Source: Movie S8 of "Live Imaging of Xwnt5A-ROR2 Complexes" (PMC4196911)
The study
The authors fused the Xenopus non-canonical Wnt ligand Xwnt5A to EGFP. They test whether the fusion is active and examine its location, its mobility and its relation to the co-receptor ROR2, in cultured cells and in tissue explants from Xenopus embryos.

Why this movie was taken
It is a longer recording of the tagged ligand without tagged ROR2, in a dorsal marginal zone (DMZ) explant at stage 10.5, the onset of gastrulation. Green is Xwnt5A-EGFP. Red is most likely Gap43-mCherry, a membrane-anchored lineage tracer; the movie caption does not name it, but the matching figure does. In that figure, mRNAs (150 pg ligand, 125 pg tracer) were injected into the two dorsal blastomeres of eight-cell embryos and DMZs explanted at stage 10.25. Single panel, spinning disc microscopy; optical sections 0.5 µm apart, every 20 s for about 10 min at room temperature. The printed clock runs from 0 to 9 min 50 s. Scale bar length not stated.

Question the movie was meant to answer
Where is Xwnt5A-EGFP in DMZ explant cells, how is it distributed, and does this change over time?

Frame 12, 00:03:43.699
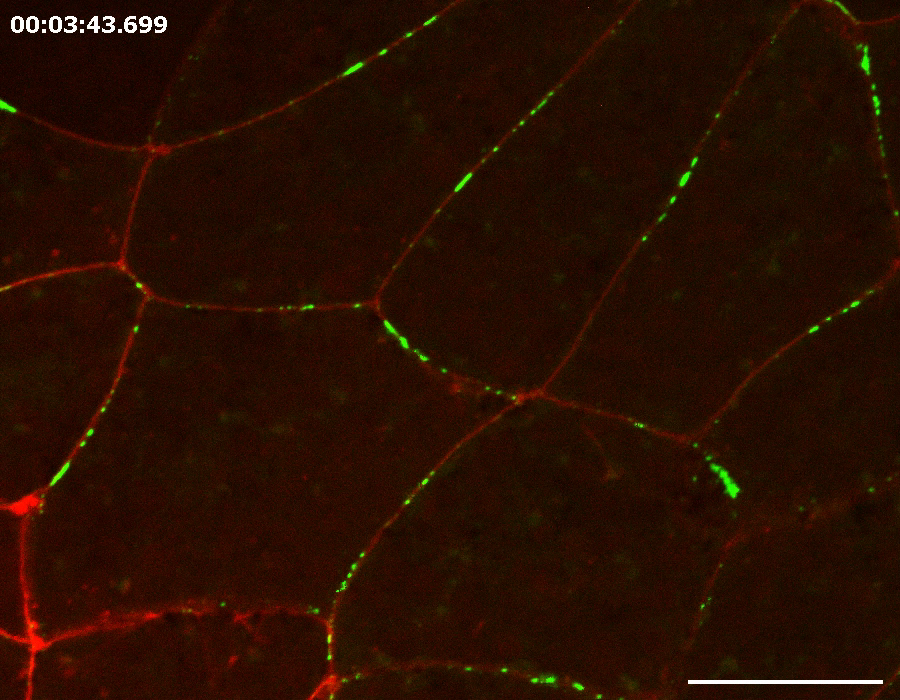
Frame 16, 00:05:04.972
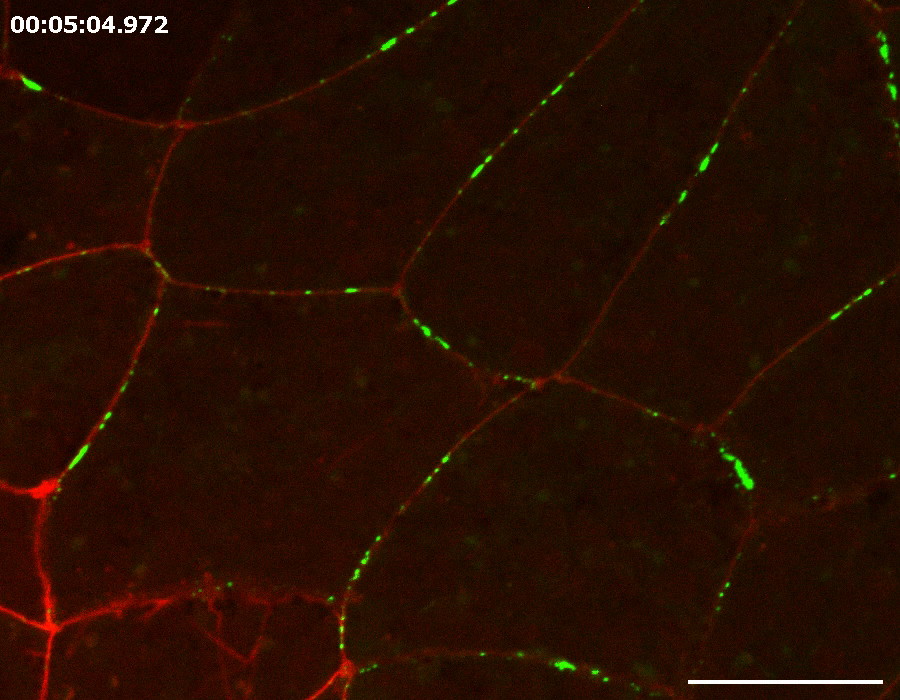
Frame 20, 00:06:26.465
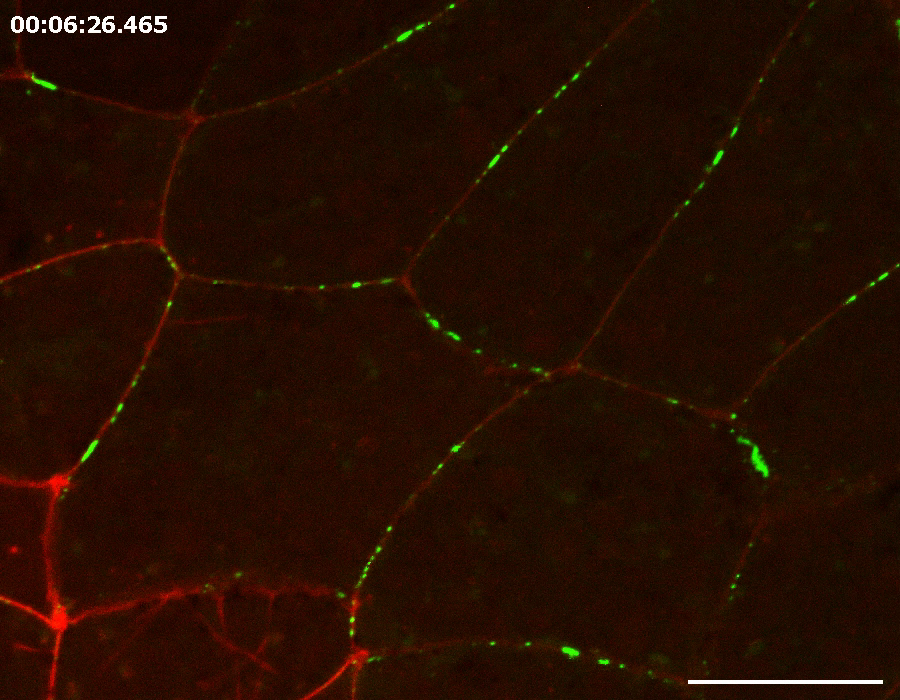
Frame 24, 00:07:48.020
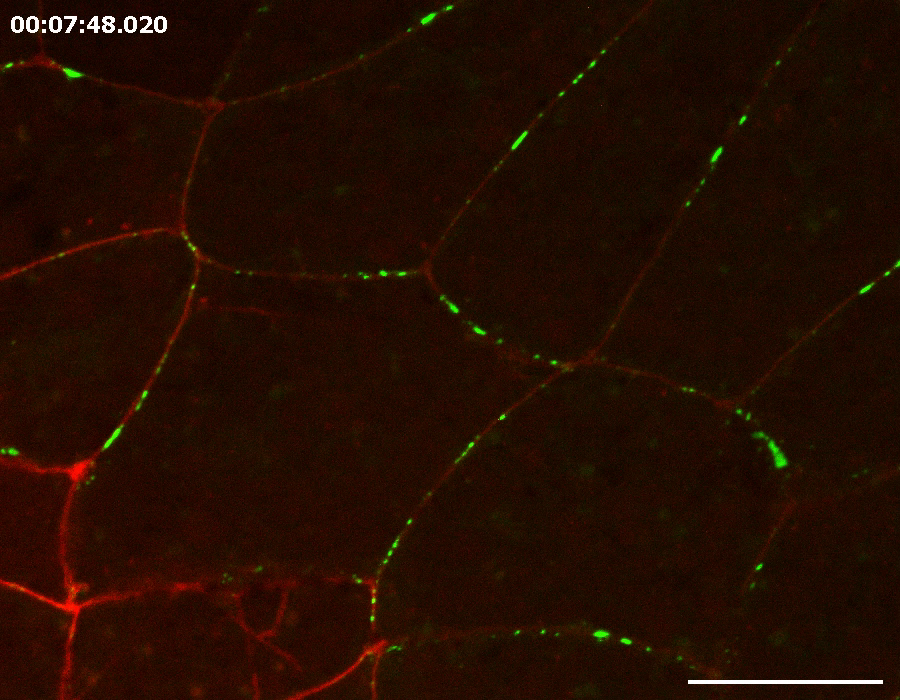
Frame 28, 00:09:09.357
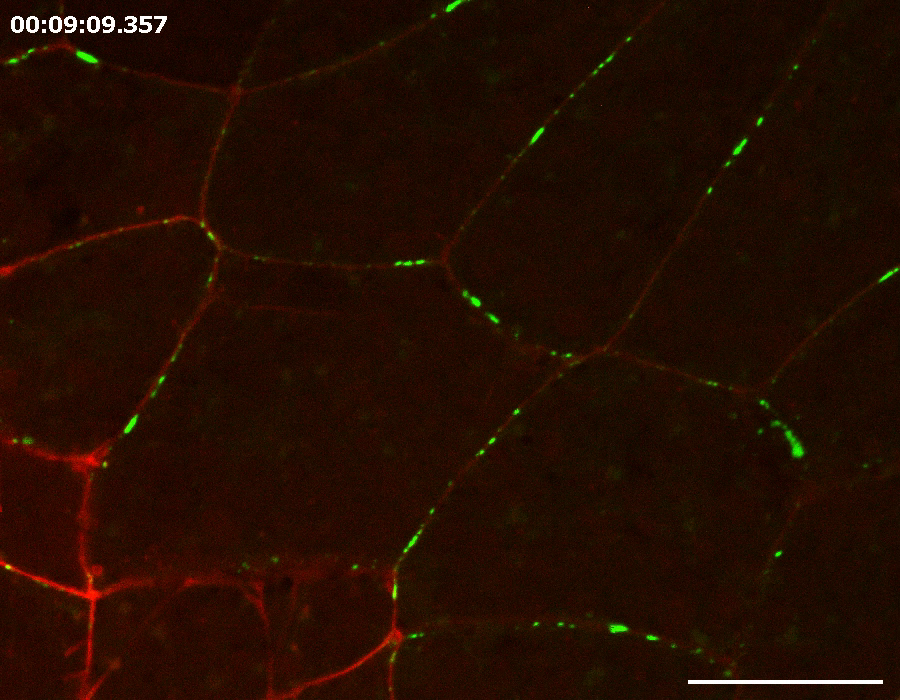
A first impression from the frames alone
Ligand puncta lie beside the brightest membrane, on the weakly marked neighbour's side. Frames show: on most contacts the puncta sit on the membrane line. At these borders they look slightly displaced from the membrane peak, toward the cell with the darker interior. The corner puncta lie on the side of the large dark cell, the lower-border puncta lie above the line, and the cluster that enters late on the outer contact also lies above its line. The displacement does not point the same way at all three places, so a simple channel misregistration is unlikely. Inference: the weakly marked cell may hold the ligand at or just beneath its surface, while the marker-rich partner supplies most of the visible membrane signal. This could help with the notes' open question of which neighbour holds a cluster. A tilted contact could also separate the two signals.

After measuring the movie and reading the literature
Off-line Wnt dots lie on smeared membrane
At one border the tagged Wnt dots sit beside the brightest membrane line but still on a wide smear of membrane signal, so the offset does not tell us which of the two cells holds the ligand.

The question was whether Wnt5A clusters sit on the weakly marked side of contacts between a marker-rich and a marker-poor cell.

The displacement is real in places. In the right half of the lower border 102 of 155 puncta lie more than 4 px toward the dark cell and 2 of 155 the other way. The median is 4.5-6.5 px through frame 24 and 11.8 px in frames 25-30, so it starts before frame 12. The outer contact rests on essentially one late cluster. Corner puncta lie on the dark side, mostly beside a swollen vertex; mid-contact puncta were 7 px off early and on the line from frame 13.

The rule fails on its nearest control. The short contact of the same bright cell carries puncta on its line (n=134, medians -1.0 to +0.5 px). Puncta also lie beside smeared membrane at weak/weak places. Movie-wide, 44% of 329 displaced puncta point to the darker interior; in Movies S1, S2 and S7 it is 52-57%.

The first reader's exclusion of misregistration is invalid: right at a vertical contact and up at two horizontal ones are components of one vector, which is also the drift direction. The fitted shift is nevertheless only 1.2 px, and injected shifts were recovered.

What is seen at the lower border is that displaced puncta are still on membrane signal. 80 of 102 lie inside a one-sided red band, and red beside the punctum exceeds the interior in 102 of 102, against 48 of 102 at the mirror position. The band extends 9.5-18.5 px upward and 5-6 px downward. I infer a slanted contact face with the sharp line as one edge. This is untested, because no z-stack exists. Evidence against it: offset and band width both grow with time, and with time removed they are unrelated (r=0.06); a pooled skirt index did not generalise; and the band could be the dim cell's own membrane.

Neighbour-side holding is therefore not excluded at this border, but nothing here supports it, and ownership cannot be read from two channels at this resolution. Recent Xenopus work needed STED and tracers in adjacent cells to do that. The source paper reports mobile surface clusters and does not measure sidedness (figures).

Verdict: offset partly confirmed, neighbour-side reading not supported, most likely contact geometry at one border. Nothing new is established.

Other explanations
1. Ligand at or just under the weak neighbour's surface (about 8%). FOR: sign fits at three places; the band could in principle be the weak cell's own membrane. AGAINST: short contact on-line, n=134; no sign bias in 329 displaced puncta here or in three other movies. Two apposed membranes are too close to be resolved as 5-12 px (established knowledge; scale bar length not stated), so this needs intracellular puncta or a separated contact.
2. Vertex geometry with unequal marker (about 15%; main factor at the corner). FOR: large offsets cluster at the swollen vertex; mid-contact near 0 in frames 13-30. AGAINST: mid-contact medians +6.8 and +7.5 px in frames 1-12.
3. Protrusions or ruffled, overlapping cell edges rather than a plain tilt (about 8%). FOR: red filaments move along the lower border and the brightest line wanders. AGAINST: the band is continuous along the right half.
4. Channel misregistration or lag with drift (about 4% as main cause). The reader's exclusion is invalid: right at a vertical contact and up at two near-horizontal ones are components of one up-right vector, the drift direction (about +3.5,-3 px per frame from hand-set landmarks). Excluded instead by the fit, about 1.2 px.

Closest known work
Nearest: PMC12935041 (opened, passages): Xenopus; uses STED with membrane tracers in adjacent cells to assign polarity proteins and Wnt11 to sides of a boundary. Same question; differs in ligand, stage and in having the resolution and labels this movie lacks.
PMC5719454 (opened, passages): Wnt8 puncta at Xenopus cell boundaries; puncta inside receiving cells are internalised.
PMC8139832 (opened, passages): mV-Wnt8 accumulates locally along boundaries, bound to cell surfaces.
PMC10764289 (opened, passages): Wnt5b-Ror2 handed by cytonemes to the receiving-cell membrane in zebrafish; precedent for ligand on the neighbour.
Left as new: nothing established.

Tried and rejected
First ridge trace of the lower border clipped at its search limit; replaced by a curved guide. Band width as a frame-by-frame predictor of offset failed once time was removed. Pooled skirt index did not generalise. 'Rich' and 'dark' are relative: late interiors 47 v 40 in the right half of the lower border, 47 v 47 in the left half. Red fades (frame mean 55 to 35), which may weaken the line and add to the late offset.

